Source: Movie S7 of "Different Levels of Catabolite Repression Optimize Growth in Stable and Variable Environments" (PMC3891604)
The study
The authors compare how Saccharomyces cerevisiae strains grow and regulate genes when the carbon source changes, using natural strains and clones evolved by repeated transfer between glucose and maltose. They follow the MAL genes, which are needed to use maltose.

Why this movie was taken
It follows single cells and the microcolonies they form. The strain is evolved Isolate 1 (S288c background, HXK2 mutant) carrying a MALS-mCherry fusion; mCherry reports the amount of maltase (MalS), a readout of MAL gene expression. Cells were pregrown in glucose only, so they start with MAL genes uninduced, then moved to medium with both glucose and maltose on an agar pad. Single panel: brightfield (grey), with mCherry fluorescence as the reporter channel; its display colour is not stated. Methods give brightfield every 5 min and mCherry every hour. The printed clock starts at 0.133 h; the end time is unsure. Scale bar 5 µm.

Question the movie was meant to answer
Does MalS-mCherry signal change as these cells grow in mixed glucose and maltose, and how is any signal distributed among cells within and between microcolonies?

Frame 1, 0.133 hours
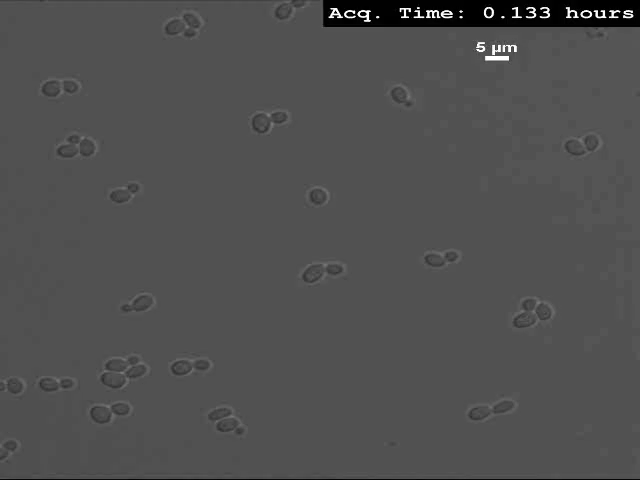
These budding yeast are the founders of future microcolonies, cells grown on glucose alone and just placed on a pad that offers glucose and maltose together. From other work, using maltose requires a permease to import it, maltase (MalS) to split it into two glucoses, and a MAL activator that switches on both genes when maltose is inside the cell. Glucose normally blocks this circuit: Mig1 represses the MAL genes, and the permease is inactivated and degraded, so little inducer enters. Hxk2, the main glucose-phosphorylating hexokinase, is also needed for full repression, so this evolved HXK2 mutant may repress less tightly. The experiment asks whether such cells make MalS-mCherry while glucose is still present, and whether all of them do.

For now the cells are actively cycling and show no detectable maltase reporter. Nearly every founder carries a bud, from tiny new ones to buds approaching mother size, so the population is dividing asynchronously with no sign of arrest after the transfer. Scattered pairs and groups of up to four are probably mothers with recent daughters. The lack of visible mCherry fits uninduced MAL genes, although weak basal expression could be missed at this display setting.

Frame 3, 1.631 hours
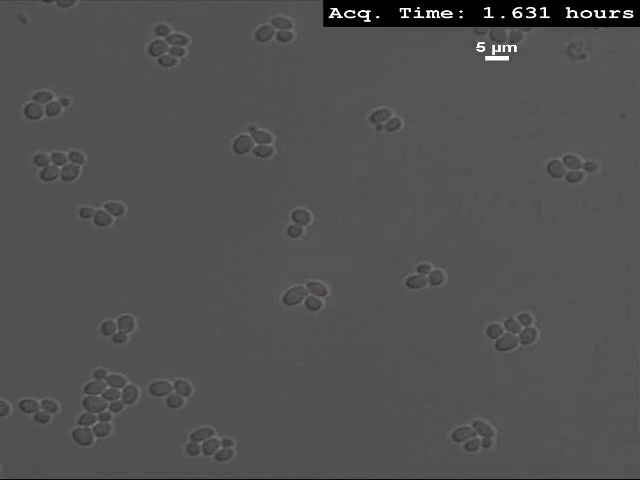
The cells keep growing and dividing at a good pace, which fits continued glucose use without a lag. In about 1.5 hours most founder pairs have become groups of three or four cells or buds, and the area they cover has grown about 1.6-fold. Earlier buds have filled out to near mother size and new buds have emerged, while the lone unbudded founder now carries a large bud. This is roughly one round of budding, and daughters stay beside their mothers, starting clonal microcolonies.

Nearly all cells still lack visible MalS-mCherry, so sharing a medium with maltose has not switched on the MAL genes across the population. One possible exception is a cell in a central three-cell microcolony, probably the founder's grown bud, which shows a very faint reporter signal its neighbours lack. If real, it could mark early, cell-specific escape from glucose repression, but it is close to the detection limit and needs to persist. mCherry maturation and the 1.5 h between the images shown would both delay when induction becomes visible.

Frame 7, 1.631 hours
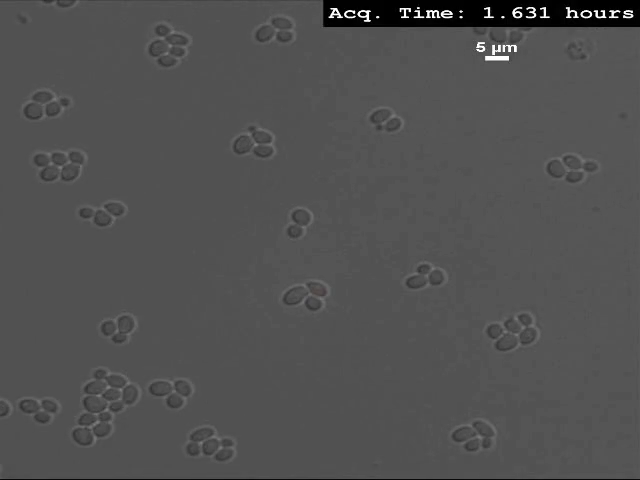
The yeast have not visibly changed, and the printed clock still reads 1.631 hours, so this is the same time point held on screen. Every bud and cell outline matches, and nothing can be said here about growth or induction rate.

The faint MalS-mCherry signal stays confined to the same cell of the central three-cell microcolony and is now a little easier to see. That makes a passing display flicker less likely, but the repeated time point cannot show that maltase is accumulating or that the signal persists. If it is real, its restriction to one cell is informative: a mother and bud share cytoplasm until they divide, so a signal missing from adjoining relatives would suggest that this cell made most of its maltase after separating from them. That would fit a cell-by-cell decision to induce MAL genes, while the rest remain below detection, probably still repressed. Autofluorescence of a single unhealthy cell remains possible.

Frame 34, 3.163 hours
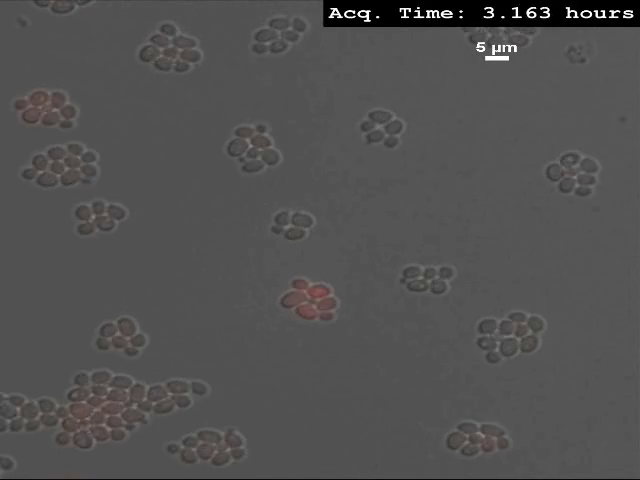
The yeast are now making maltase while still dividing: MalS-mCherry has appeared in many microcolonies as cell numbers roughly doubled in 1.5 hours, with no sign of a growth pause. The early glow in the central microcolony was real induction, because that cell is now among the brightest and all its relatives have followed, making autofluorescence of one sick cell unlikely.

Induction differs mainly between microcolonies: the central family is strongest, the one near the upper left is moderate, and others are faint or undetectable. Relatives are more alike, though not equal; the large elongated central cell is dimmer than two of its neighbours. New buds can inherit permease, activator and maltase, but the already separate relatives probably shared a predisposition to induce. Once maltose enters, permease induction should reinforce its own uptake.

The crowded merged cluster also glows, most toward its middle, so local glucose depletion or overlapping blur may contribute. Crowding cannot explain the small, isolated central family, which fits weakened repression in this HXK2 mutant.

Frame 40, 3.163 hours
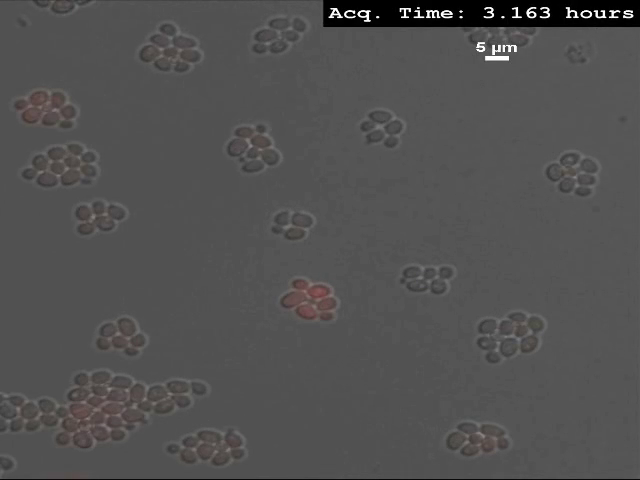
The yeast have not visibly changed. The printed clock still reads 3.163 hours and every bud and cell outline matches, so this is the same time point held on screen, and nothing can be said about further growth or maltase accumulation.

The distribution of MalS-mCherry is unchanged: strongest in the central family, moderate in the upper-left family and the crowded cluster, and weak or undetectable in most others. Weakly induced families are already uneven. In the seven- or eight-cell family beyond the small one nearest the central family, two adjoining cells on one side carry a faint signal their relatives lack, and in the lower-right family the faint signal is strongest in one cell and its neighbour at one end. That could mean a sublineage in each family has begun to induce, but the signal is close to the detection limit and blur from touching neighbours could contribute.

mCherry is generally long-lived, so brightness reflects maltase made so far minus dilution by growth, not the current MAL transcription rate. A dividing family must therefore keep making maltase to stay bright, which only a later time point can test.

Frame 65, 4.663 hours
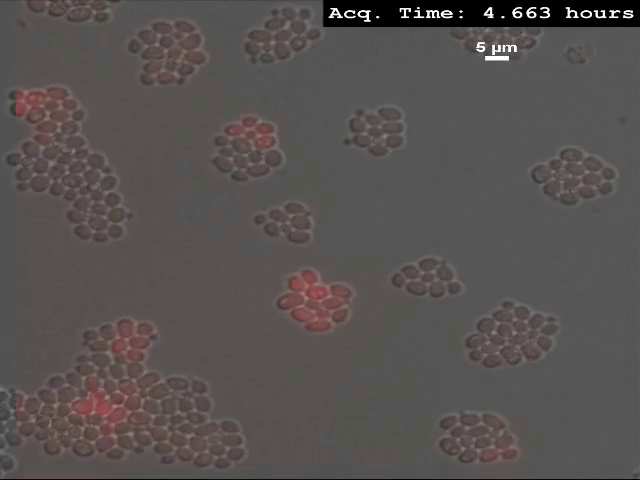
The yeast are now splitting into strong and weak maltase producers, even among close relatives, while cell numbers nearly double again. Beyond the small dim family nearest the central one, a family of about fifteen has split: about five adjoining cells on one side carry bright MalS-mCherry and their neighbours almost none. These lie on the side where two cells glowed faintly at 3.163 hours. The lower-right family has a bright group of two or three at its edge, again where its faint pair was, and the merged cluster a bright core. My earlier view that induction differs mainly between microcolonies needs revising: bright patches probably mark sublineages whose ancestor switched on and passed permease, activator and maltase to its daughters, though lineages were not traced here.

The central family stayed bright while growing from about seven to a dozen cells, so it must have kept making maltase. Large, crowded families remain dim, so crowding alone does not trigger induction. They grow well too, probably still on glucose. Raised background toward the left makes faint cells there hard to call induced.

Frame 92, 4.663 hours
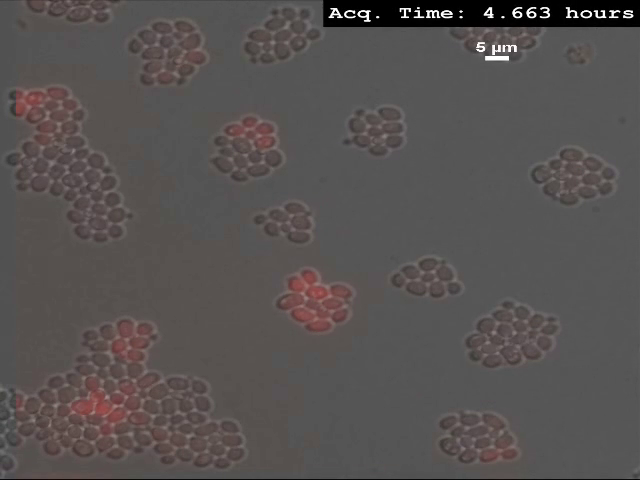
The yeast have not visibly changed. The printed clock still reads 4.663 hours and every bud and outline matches, so this is the same time point held on screen, and it adds nothing about growth or maltase accumulation.

The held pattern does help narrow down the cause. In the split family, bright MalS-mCherry cells touch dim relatives with almost no gradient between them. Neighbours this close should meet nearly the same glucose and maltose, so local sugar alone probably cannot explain the difference. A heritable internal state, such as how much permease and activator each cell carries, fits better. The elongated upper-left colony makes a different point: it formed when three separate families grew together after 3.163 hours, and its bright end is the family that was already moderately induced. That family kept its state while the two it merged with stayed dim, so touching an induced family has not switched them on. Cells in the narrow strip at the left edge cannot be scored, because the reporter image stops abruptly there, partway through a bright cell.

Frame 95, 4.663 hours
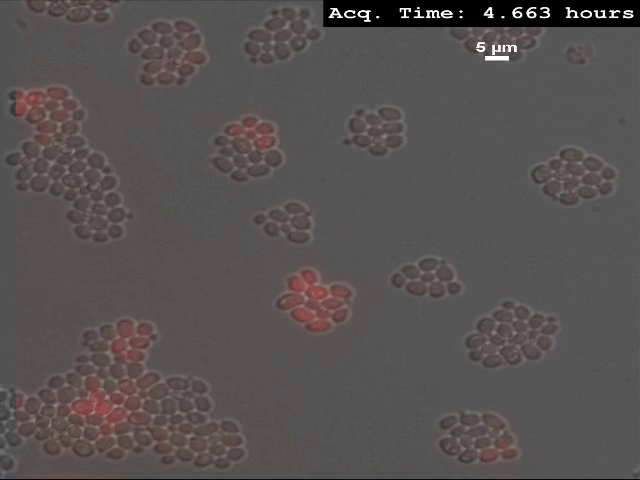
The yeast have not visibly changed. The printed clock still reads 4.663 hours and the same buds and MalS-mCherry patches remain, so this held time point says nothing new about growth or whether dim cells will induce later.

The size of each bright patch hints at when its cells switched on. With numbers nearly doubling between time points, the five or so bright cells of the split family descend from two or three cells at 3.163 hours, which matches the two adjoining cells that were faintly positive on that side. The two or three bright cells at the edge of the lower-right family match its faint end pair in the same way. Both patches had therefore probably begun to induce by 3.163 hours, from one or two cells each, and nothing shows that one began later than the other. The central family, induced throughout, fits commitment near the founder stage. Commitment at different stages of family growth suggests infrequent switching events that are then inherited, but only lineage tracing could confirm it.

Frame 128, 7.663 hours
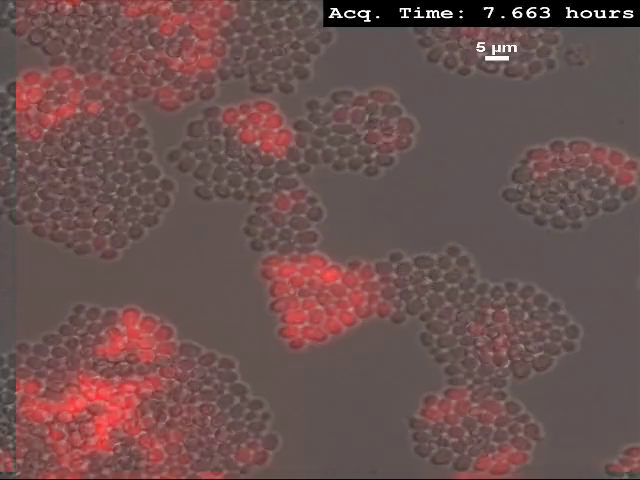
Maltase induction is spreading by two routes: committed cells multiply, and previously dim cells switch on. Induction seems stable through division. The central family stayed bright while growing from about a dozen cells at 4.663 hours to roughly two dozen at 6.163 and more than forty now, so it must have kept making MalS-mCherry. In the split family, the five or so bright cells became eight or nine at 6.163 hours and then a dozen or more, still one compact sector against dim relatives, which supports inheritance over recruitment of neighbours.

New patches show other cells inducing late. The far-right family had no distinct patch at 4.663 hours; at 6.163 about eight cells along one whole side glowed faintly, strongest at one tip, and that band is now a clear arc of a dozen or more. About one round of division explains its growth, so it may be one or a few sublineages brightening together. The lower-right family gained a second, separate patch, and the large family at the upper left became strongly induced along one flank. Falling glucose may be easing repression, but dim families still grow well, and the dim family now touching the central one remains largely uninduced, arguing against a contact-spread signal. Brightness in the merged core is inflated where cells now pile up.

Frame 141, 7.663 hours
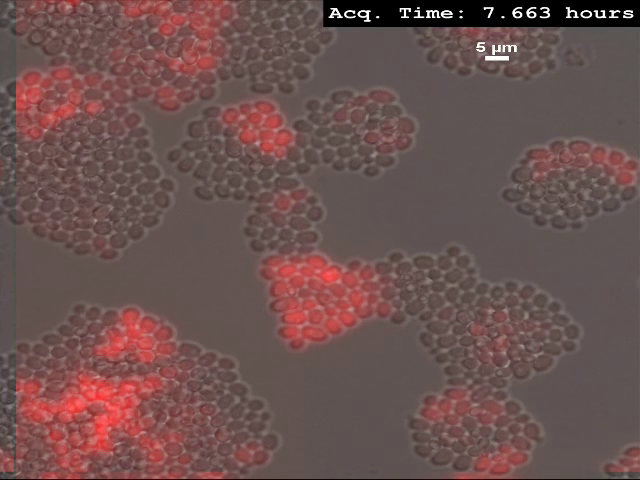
The yeast have not visibly changed. The printed clock still reads 7.663 hours and the same cells and MalS-mCherry patches remain, so this held time point adds nothing about growth or further induction.

The held pattern does show intermediate maltase levels. The arc in the far-right family averages somewhat under half the central family's signal above background, up from about a fifth at 6.163 hours, and stays brightest toward the tip that was strongest then. The small family just above the central one has one moderately bright cell with a few fainter neighbours, and the large left-hand colony has one or two faint cells at its lower edge. A stable protein in dividing cells takes a few generations to reach its plateau, so these weaker cells probably switched on recently and are still accumulating maltase. A lasting, partly induced state is the alternative; if they are simply late, they should brighten toward the central family's level.

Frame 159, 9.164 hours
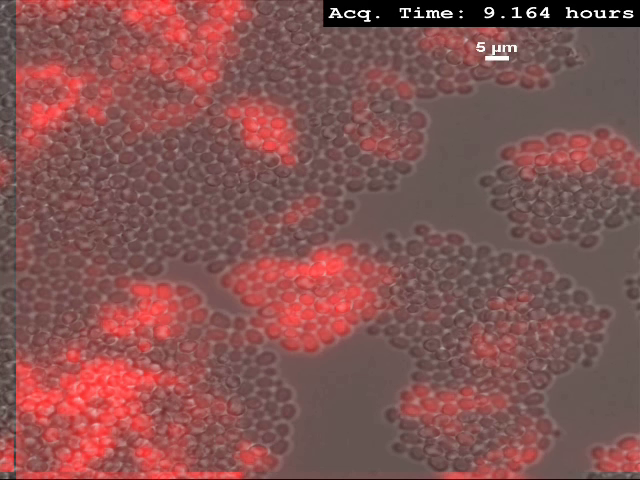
Late-switching cells are catching up, which supports slow maltase accumulation over a fixed half-induced state. The far-right family's arc has grown and risen to about 60% of the central family's level above background, while its other half stays dim. The upper patch of the lower-right family has strengthened into a band. The weak cells within the larger family above it have brightened only modestly, so some may have switched later or hold a lower level.

The central family keeps expanding without losing MalS-mCherry, so it must still be making maltase as it divides. Dim cells also multiply, and most left-hand families have merged into a nearly continuous sheet. Even there, the compact sector of the split family remains bright among dim cells, and much of the large left-hand colony stays weak. Crowding and probable glucose decline therefore do not trigger everyone together; inherited MAL state still seems to matter. The left-hand dim cells look brighter than before, but most are no brighter than the open agar in the gap beside them, so this is mainly raised background rather than population-wide induction. A few isolated cells there do stand out faintly from their neighbours.

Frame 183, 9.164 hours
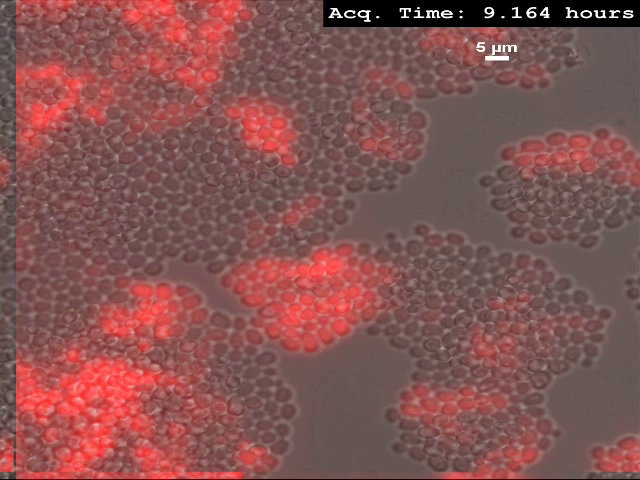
The yeast have not visibly changed. The printed clock still reads 9.164 hours and every cell outline and MalS-mCherry patch matches, so this held time point adds nothing about growth or further induction.

The held pattern does suggest that switching is still occurring at low frequency. In the far-right family, the border between strong and weak maltase producers is only about one cell wide, yet a few cells on the opposite rim carry a faint signal, separated from the bright arc by dim relatives. They are probably independent, recent switchers rather than displaced members of the arc, though lineages were not traced. Rim cells face open agar and should be among the best supplied with glucose, so local glucose depletion is an unlikely trigger. Their signal is weak, and the piled-up interior is harder to score, so a modest rise across the whole dim half remains possible.

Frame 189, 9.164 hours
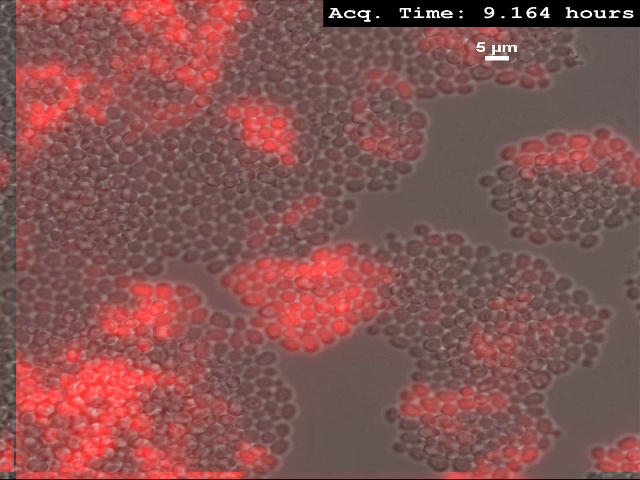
The yeast have not visibly changed. The printed clock still reads 9.164 hours and the same cells and MalS-mCherry patches remain, so this held time point adds nothing about growth or further induction.

The held pattern does separate crowding from induction. In the large left-hand colony, interior cells have piled into more than one layer, yet they carry little maltase reporter. Stacking is therefore not enough to create a strong signal or to switch on the MAL genes, even where glucose is probably depleted fastest. The bright core of the lower-left merged cluster, also piled up, must contain truly induced cells, although overlap still exaggerates how much maltase each one holds. With both strong and weak producers present after about nine hours in the same mixed sugars, the HXK2 mutation probably makes escape from repression possible rather than forcing it in every cell. A companion movie of the ancestral strain with the same reporter supports this: its cells, pregrown in both sugars, never rise above the surrounding agar even once piled up. It cannot assign the difference to HXK2 alone, since an evolved clone may carry other changes.

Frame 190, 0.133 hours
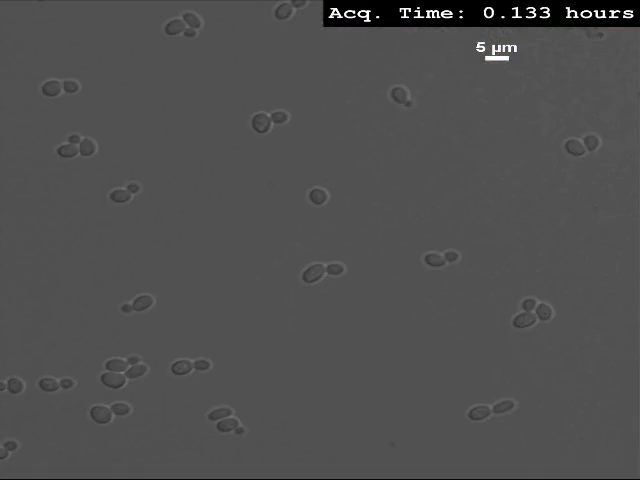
The yeast have not shut off maltase or lost their colonies: the printed clock has returned to 0.133 hours, so the movie has restarted at the founders, and this is no biological reversal. MalS-mCherry is again undetectable.

Seeing the start beside the outcome shows no visible feature that marks a founder's MAL fate. The central elongated founder and its bud gave a family induced throughout, whereas another budded founder about 25 µm away gave a largely dim one, so carrying a bud is not enough. The lone unbudded founder about 15 µm away also gave a mostly dim family with a few late-inducing cells. Starting so close together on open agar, they probably met similar sugars, so a hidden difference, perhaps in residual permease or activator or in the strength of repression, may have favoured early induction. With one such early family, chance is equally possible.

The far-right family began as a touching mother and bud or daughter. Its bright and dim halves could therefore descend from different founder cells, but the bright side was not distinct until 6.163 hours, so any initial difference could only have biased later switching. Lineages were not traced.

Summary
These HXK2-mutant yeast grow on glucose and maltose while individual lineages switch on maltase at different times. From other work, maltose entering through a permease lets the MAL activator induce permease and maltase, a positive feedback that glucose normally blocks. At 0.133 h almost all founders were budding, with no detectable MalS-mCherry. Colony area then grew about 1.6-fold every 1.5 h through 6.163 h, with cell numbers nearly doubling each step and no visible lag.

One central cell glowed faintly at 1.631 h. By 3.163 h its whole family was induced, and several others weakly so, two of them mainly on one side. By 4.663 h bright and dim relatives sat side by side within families, the bright ones on those same sides. At 6.163 h one side of the far-right family glowed faintly; by 7.663 h this was a clear arc, other new patches had appeared and older ones had enlarged, and the arc strengthened further by 9.164 h. Bright families stayed bright while dividing, so they kept making maltase. Many dim cells also kept dividing, probably on glucose. The later return to 0.133 h is only a replay.

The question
Yes, MalS-mCherry rises from undetectable at 0.133 h to strong in many cells by 9.164 h, but not uniformly. At 3.163 h the clearest difference is between microcolonies. From 4.663 h it also lies clearly within them, as compact bright sectors beside dim relatives, and at 9.164 h the merged sheet is a mosaic of bright, intermediate and dim cells.

The movie answers the change and its patchy distribution clearly. It answers the cause only partly: lineages were not traced and glucose was not measured. A companion movie of the ancestor, pregrown in both sugars, shows no cell brighter than the agar even in piled-up colonies, so the evolved background matters, though HXK2 is not isolated from other possible changes. Rising background, piled-up cells and a missing reporter strip at the left edge limit scoring of weak cells.

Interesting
1. Induction looks heritable. The compact sector of the split family grew from about five bright cells at 4.663 h to a dozen or more at 7.663 h, and its side was already faintly positive in two cells at 3.163 h. A companion movie of the same strain also keeps induced families bright for many divisions. Inherited permease and activator could sustain it. I am fairly confident of the pattern, less of the mechanism: in shifts from glucose to maltose, inherited Mal proteins did not set the lag [PMC6211830]. Lineage tracing and tagged permease would test it.

2. Local sugar alone does not set MAL state. Touching neighbours differ sharply, piled-up cells in the left-hand colony stay dim, and a few rim cells of the far-right family light up faintly. Chance switching is plausible, with moderate confidence. Microfluidic growth in constant sugars, with a glucose sensor, would test it.

3. Early induction carries no obvious growth cost. From 3.163 to 6.163 h the central family's area grew about 2.7-fold, within the 2.5- to 3.1-fold range of weakly or partly induced families. Early inducers might gain when glucose runs out. Confidence is low, because only one family induced this early and most comparison families held some induced cells. Tracking bright and dim sisters through a shift to maltose alone would show whether early maltase shortens the lag.

